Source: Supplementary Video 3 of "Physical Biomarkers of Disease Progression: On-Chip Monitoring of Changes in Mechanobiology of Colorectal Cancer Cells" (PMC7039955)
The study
The authors flow single suspended cells through a PDMS microfluidic cross-slot, where opposing streams meet at a stagnation point, and use high-speed imaging to measure cell shape over time. They compare three human colorectal cancer lines (SW480, HT29, SW620) and, as a non-epithelial comparison, HL60 leukaemia cells.

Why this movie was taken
Videos 1-3 are example events for the three colorectal lines. By the order of listing this one is probably SW620 (from a lymph-node metastasis), but the caption does not name the line. Bright field, no fluorescent marker, untreated cells. Conditions are probably those of the tracking experiments: 5 µl/min in PBS with methyl cellulose (about 33 cP, shear-dominant flow); not stated for this file. Single panel. In the paper's example image a cell enters the junction from the left and leaves to the bottom; inlet and outlet channels are perpendicular, 35 µm wide and 25 µm high. No printed clock or scale bar; the frame rate of this movie is not given (7,500-260,000 fps across the study).

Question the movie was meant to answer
What are the shape and path of a single cell before, at and after the junction?

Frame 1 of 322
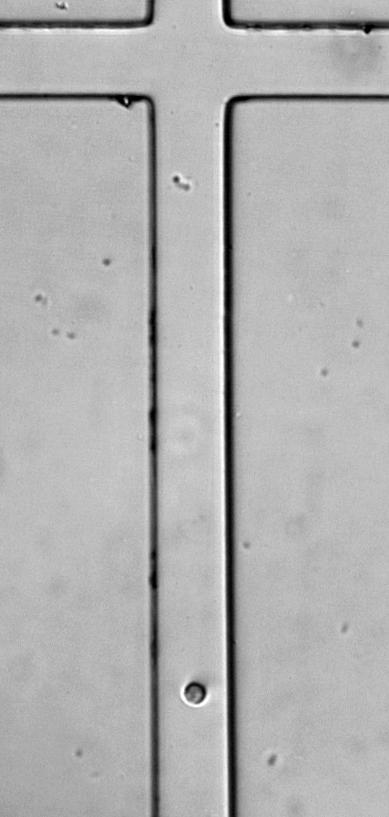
The system is a single living colorectal cancer cell, probably SW620, carried through crossed microchannels. In suspension such a cell has no stress fibres or focal adhesions pulling on a substrate. Its contractile actin cortex and membrane tension hold it round, while the cytoplasm, intermediate filaments and large nucleus add elastic and viscous resistance. At the cross, opposing streams meet and turn into the perpendicular outlets, so a cell arriving there slows, is compressed along its inlet direction and stretched along the outlet. In the probable viscous methyl cellulose medium, shear should dominate this load. Passage is too quick for gene expression or much cytoskeletal remodelling, so shape should mainly report existing mechanics: how far the cell strains, how fast it relaxes and whether any deformation persists.

At present one cell lies in the long arm, far from the junction and slightly off the midline. It is nearly circular, with a smooth outline and no visible blebs. Taking the channel as 35 µm wide, it is roughly 10–11 µm across, so the walls do not squeeze it. Roundness suggests little net deformation here, but one frame cannot show whether it is approaching, has already left the junction or is stationary.

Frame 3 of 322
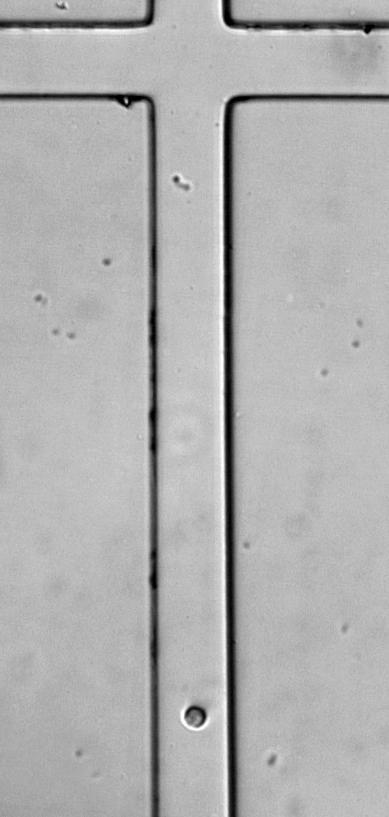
The outlet flow is carrying the cell away from the junction, which settles the direction left open in the first note: this arm is an outlet. The cell has therefore probably already passed the cross, though its passage is not shown here. It travels about 11 µm, roughly one body length, over two nearly equal steps, and keeps its lateral position. That is what passive transport along one streamline would look like, with no sign of wall contact. If 5 µl/min flows through this arm, its speed would be of order 0.1–0.2 m/s and the interval roughly 0.1 ms, far too short for crawling or active remodelling.

The cell stays nearly circular and smooth, with no visible tail or bleb. Near the midline, shear is weakest, so the flow here probably loads it little. Either the cell strained and its cortex and interior have recoiled, or it was never strongly stretched; without its junction shape, these cannot be separated.

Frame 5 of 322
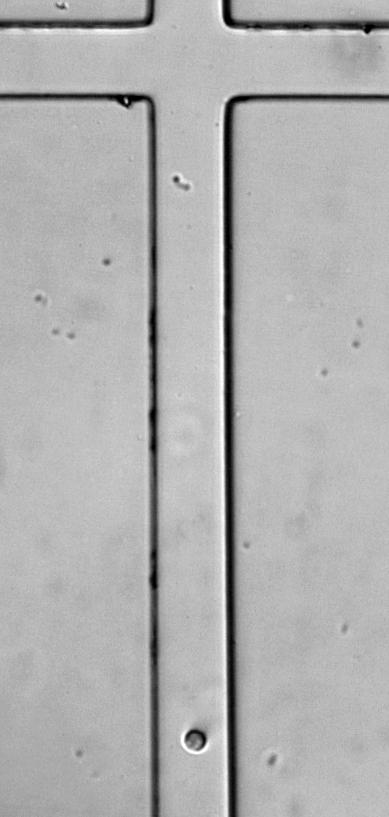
The cell keeps its round shape while the outlet stream carries it further from the junction, so its cortex and interior appear to be at, or close to, mechanical equilibrium with this flow. It advances another 11 µm or so in two equal steps, matching the previous interval, and stays close to the midline. The unchanged speed suggests that it has left the accelerating region near the cross and now moves with a steady channel flow.

No further rounding is visible. Any large strain imposed at the junction must therefore have recovered before this stretch of the arm, although a residual elongation of a few percent, or a slow viscous relaxation, would be hard to resolve over so short a time. The darker rim on one side keeps its orientation and is probably optical, so it is not evidence of polarity. The mottled interior is too indistinct to show whether the cell is rotating.

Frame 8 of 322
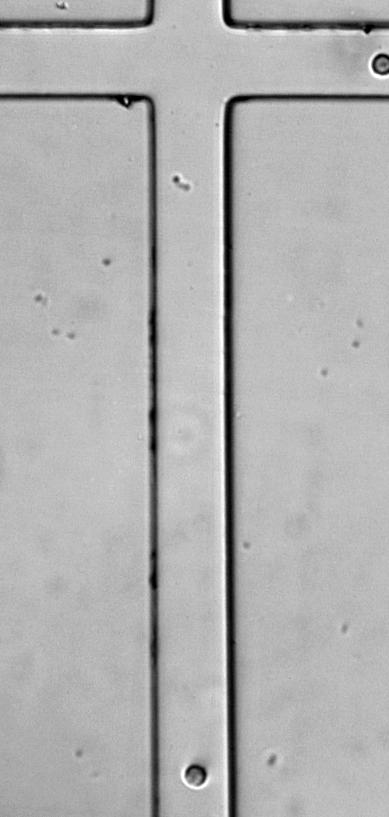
A second cell enters the imaged part of a side arm and moves toward the junction, which supports reading the perpendicular arm as an outlet. It is probably the cell that will show the sequence the study needs: shape before, during and after loading. Its visible outline is smooth and roughly circular, similar in size to the first cell, although the field edge still clips it. Its cortex and interior are therefore probably near their resting shape, giving a provisional baseline for later strain.

The newcomer lies close to the inlet midline, about 90 µm from the centre of the cross. Its path so close to the midline should take it near the stagnation point, where it would slow most and be loaded longest. It advances roughly 5 µm in its one measurable step, close to the first cell's pace, as expected if the arms carry similar flows. The first cell continues down the outlet, still round and at a steady speed, with no delayed shape change.

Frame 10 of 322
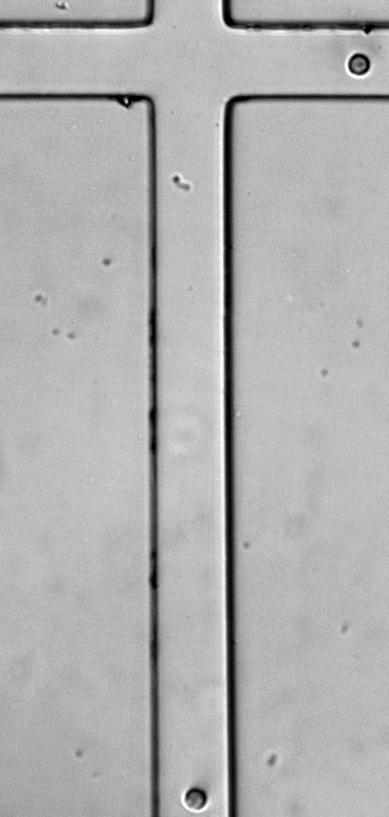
The approaching cell is now wholly in view and circular, which confirms the provisional baseline: its cortical tension and interior are holding the resting shape before the junction loads it. Its outline is smooth and about 10 µm across, with no bleb or bullet-like distortion, so inlet shear is not straining it visibly. It covers about 5.5 µm in each of two equal steps, keeping within a micron or two of the midline and reaching roughly 80 µm from the centre of the cross. Without slowing or flattening, it has probably not yet entered the region where the opposing stream compresses it, likely within about a channel width of the cross.

The departing cell moves at the same pace, consistent with nearly balanced flow in these two arms. It remains round after about 50 µm of outlet travel since the first frame, so any recovery visible at this resolution was finished earlier.

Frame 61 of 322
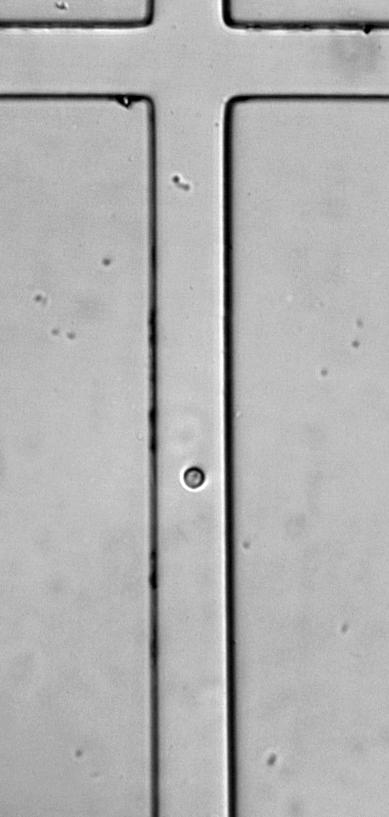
The approaching cell has passed through the cross, been stretched slightly and regained its resting shape; at frame 61 it is carried passively down the outlet. The opposing stream began to slow it inside about 30 µm of the centre. Its speed fell from 5.6 to about 2.5 µm per frame near frame 25 as it turned, and it stayed below half its inlet speed for only about three frames. It never stopped, probably because it entered nearly 2 µm off the midline, toward this outlet, and so missed the stagnation point.

Its axes were equal on approach. It became about 5% longer along the outlet, and this peaked near frame 31, some 25 µm past the cross, while the fluid was still accelerating. A peak that lags the slowest point fits a viscoelastic body still being pulled along the outlet. The stretch decayed over roughly nine frames and was gone by about 100 µm. From about 140 to 200 µm the cell is circular and 10 µm across, as it was in the inlet, so cortical tension and the elastic interior restored it without visible residual strain or bleb. Its internal texture turns slowly, as expected for a body slightly off the midline in sheared flow.

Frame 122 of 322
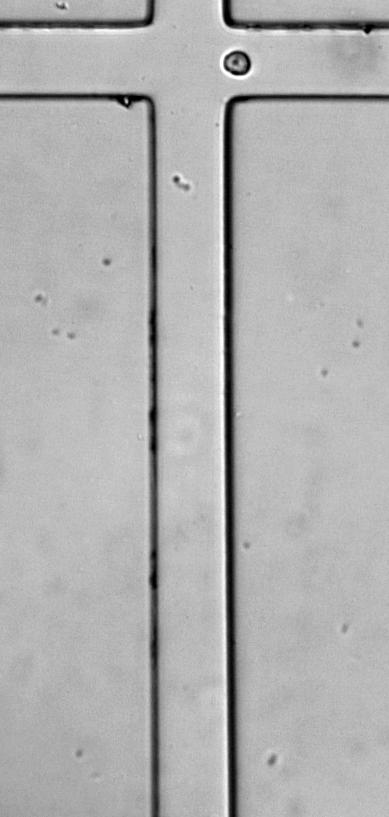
A third cell now reaches the mouth of the cross and is just beginning to feel the opposing flow; the cell previously in the outlet has left the field, near frame 90. The newcomer runs at a constant 5.5 µm per frame, about 1 µm off the midline, until it is some 30 µm from the junction centre. It then slips to about 5.2 µm per frame at 22 µm. The junction load therefore begins gently within one channel width, and any strong slowing must come closer in.

This cell is larger, roughly 12.5 µm, and slightly irregular, about 11% longer along the inlet than across it. That shape is unchanged over the whole approach and present well before the cross, so it is probably its resting form or a mild inlet effect, not junction strain. The size difference could reflect cell-cycle stage or ordinary variation within the line. Later strain should therefore be judged against this cell's own entry shape, not an ideal circle.

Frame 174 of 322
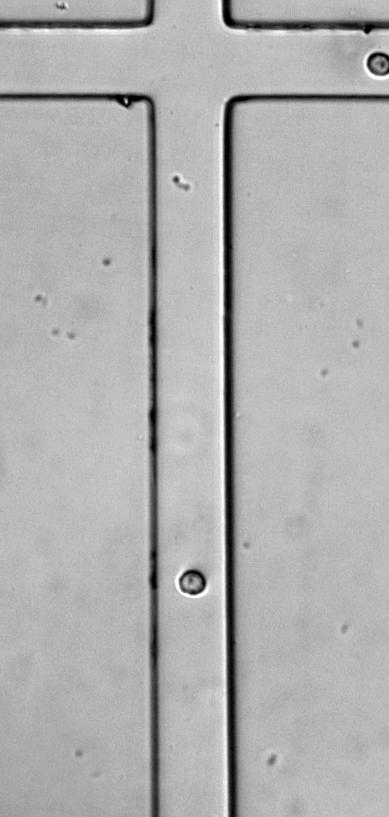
The larger cell has been strained at the cross and is close to its resting form again. As it turned, its speed fell from 5.5 to about 1.9 µm per frame near frame 128, lower than the smaller cell before it. It also entered closer to the midline, which brings a cell nearer the stagnation point, so size need not explain the longer slowing. The flow compressed it along the inlet and drew it out along the outlet: the outlet-to-inlet axis ratio rose from 0.90 on entry to about 1.07 near frame 134, some 20 µm past the cross.

The stretch decayed over roughly 15 frames. By about 200 to 250 µm past the junction the cell is again 7% wider across the outlet than along it, moving steadily at 5.7 µm per frame. This is most of the way back to its entry shape, held in nearly the same orientation, so the irregular outline is mainly its own form. A dark internal spot keeps almost the same orientation over the last steps, suggesting little rotation, as expected close to the midline where shear across the cell is balanced.

Meanwhile, another apparently round cell enters the same inlet near its midline, still unloaded.

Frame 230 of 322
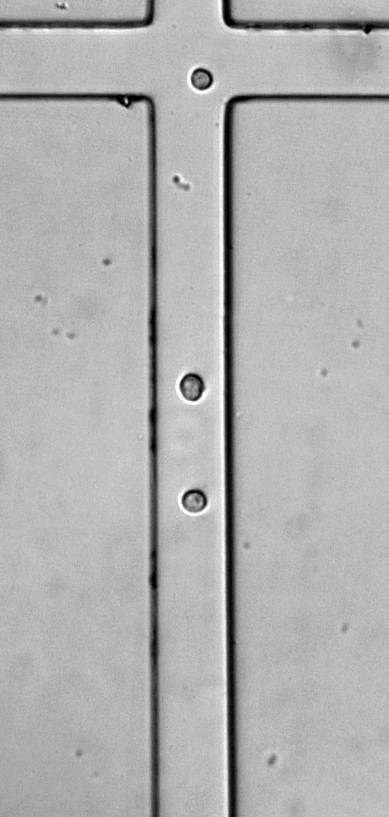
The junction is loading cells in quick succession. Two have turned since the last note, near frames 192 and 200, and a third is turning now. The third slows from 5.6 µm per frame along the inlet to about 1.5, mostly within 25 µm of the junction centre, while drifting toward the long outlet. As it slows, its outline goes from about 11% longer along the inlet to equal axes. This progressive change fits compression on the inlet axis with the start of outlet stretch.

The two earlier cells share the outlet at about 5.7 µm per frame, some 54 µm apart. The leader, the cell last seen entering, went from an outlet-to-inlet axis ratio of 0.93 to 1.05 just past the cross and has now returned to 0.93. The follower was already irregular in the inlet, with a flank bump and an oblique long axis about 10% longer than its short one. The cross drew it out to a ratio of 1.22 near frame 208, the largest elongation so far, and it has since eased from about 1.15 to 1.13 between 105 and 155 µm past the cross. Its present shape is therefore an intrinsic irregularity plus junction strain that is still relaxing. The bump turns slowly with the cell body, so it is part of the cell, not a bleb raised by the load.

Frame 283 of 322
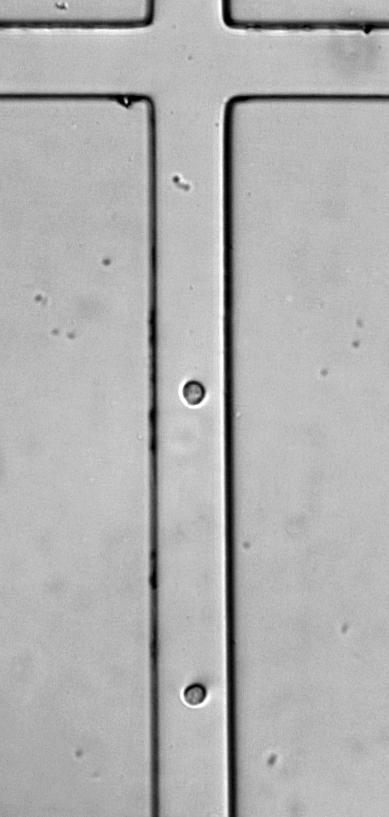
Two more cells have been strained and are recovering in the outlet, and the earlier elongated cell has relaxed and left. The leader, 10.5 µm across and about 300 µm past the cross, is the cell last seen turning. After that it reached a small peak near frame 235, about 5% longer along the outlet, compared with 11% shorter on entry. It regained full outlet speed within about ten frames and lost that stretch over roughly the next ten to fifteen. It is still oblong by about 13%, as it was before the cross, but its long axis now lies obliquely and keeps turning slowly in the off-midline shear. That is a resting irregularity being rotated, not leftover stretch.

The follower is a new cell that turned near frame 254. It went from nearly equal inlet and outlet axes to about 16% longer along the outlet near frame 260. From about 105 to 160 µm it is still 10% longer, easing only slightly. Both move about 5.7 to 5.8 µm per frame near the midline.

Before leaving near frame 267, the earlier elongated cell had relaxed to about 10% longer than wide, the same overall elongation it had in the inlet. Its junction strain therefore largely recovered within the imaged outlet, with a decay of about 18 frames.

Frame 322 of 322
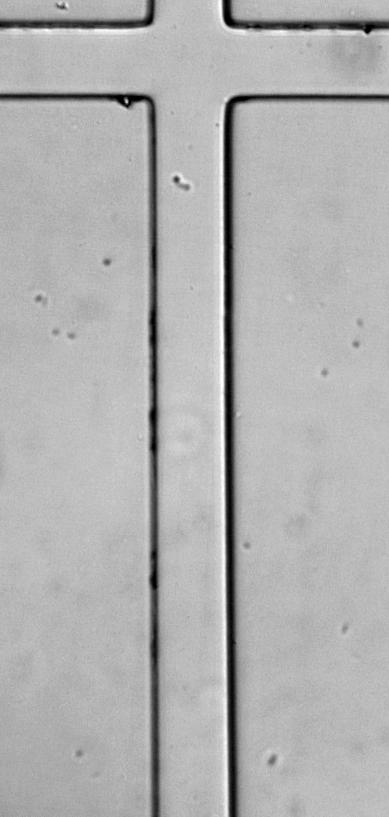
The last cell finishes its passage as a passive, intact body and leaves the imaged outlet near frame 320. It is the follower from the previous note. It holds about 5.6 µm per frame, a couple of microns off the midline, until it exits, with no sign of adhesion or drag at the wall.

It is about 11 µm across. Its length along the outlet falls from about 10% over its width to about 4%, but it does not become circular: it is still roughly 9% longer along an oblique axis. The internal texture turns in the same sense as the outline, so most of this late change along the outlet is slow rotation of an uneven cell in the off-midline shear. Any slow viscous relaxation would be a smaller part. A strain read only along the channel axes would mistake this turning for recovery.

The leader has also left, and no cell remains in the inlets or the cross. Every cell followed through the junction has come out intact, with modest strain that mostly recovered and no new bleb or visible rupture.

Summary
Suspended colorectal cancer cells, probably SW620, travel as passive, nearly round bodies 10–12.5 µm across. The actin cortex, membrane and interior set their shape without attachment to a surface. The first cell is already in the outlet at frame 1. Six more enter one at a time from the same side inlet, slow inside about 30 µm of the junction centre and turn into the same outlet, slowest near frames 25, 128, 192, 200, 229 and 254. Speed falls from about 5.6 to 1.9–2.5 µm per frame, never to zero, and recovers within about ten frames. Each cell is compressed along the inlet and stretched along the outlet, peaking 20–30 µm past the cross, and then relaxes. No new bleb or rupture is seen, and the last cell leaves near frame 320. The frame rate is not given. The whole movie lasts roughly 10 ms if one arm carries 5 µl/min, or about 45 ms at the 7,000 frames per second used in companion work under the probable conditions of this movie (PMC6428867). Either is too short for gene expression or much cytoskeletal remodelling to set the shapes.

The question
The movie answers it. The path is a steady run within 1–2 µm of the inlet midline, a slow turn at the cross, then a steady run down the outlet. Before the junction, one of the six cells is circular and five are slightly irregular, up to about 14% longer than wide. At and just after the junction, the outlet-to-inlet axis ratio rises from 0.89–1.04 to 1.05–1.22. In strain units, (H−W)/(H+W), with H along the outlet and W along the inlet, that is a gain of about 0.03 for the roundest cell and 0.06–0.09 for the others. Companion work found a mean peak of 0.08 for SW480 under the same nominal flow (PMC6428867). Afterwards, the strain decays over roughly 9 frames in the round cell and 13–18 in three of the others, and cells mostly return to their entry elongation. Rotation mixes with relaxation in the remaining two, so their recovery times are uncertain. The times stay in frames because the frame rate is unknown.

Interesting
First, all six cells that turn take the same outlet, and each enters 1–2 µm off the midline toward it, so entry offset could decide the route, though unequal outlet resistance is not excluded. I am confident of the pattern but not the cause. Tracking offsets while adjusting outlet pressure would test it.

Second, the two largest cells (12.5 µm) slow most, to 1.9 µm per frame against 2.2–2.5 for the rest. They also enter closest to the midline, so size and path cannot be separated with six cells. Comparing cells of different size at matched offsets would help.

Third, the cells turn slowly as they move down the outlet, all in the same sense, by roughly 30–60° over 300 µm, least in the two nearest the midline. Shear across an off-midline cell would do this. Because most cells are not perfectly round, turning changes their length along the channel and can look like recovery or residual strain. The most elongated cell, near frame 208, shows why entry shape matters: its flank bump and about 10% elongation were there before the cross, and only the excess above that relaxed. Whether it is a dividing cell, a doublet or simply irregular is unknown. A DNA stain would help, and actin disruption with latrunculin would test how far the cortex sets the recovery.

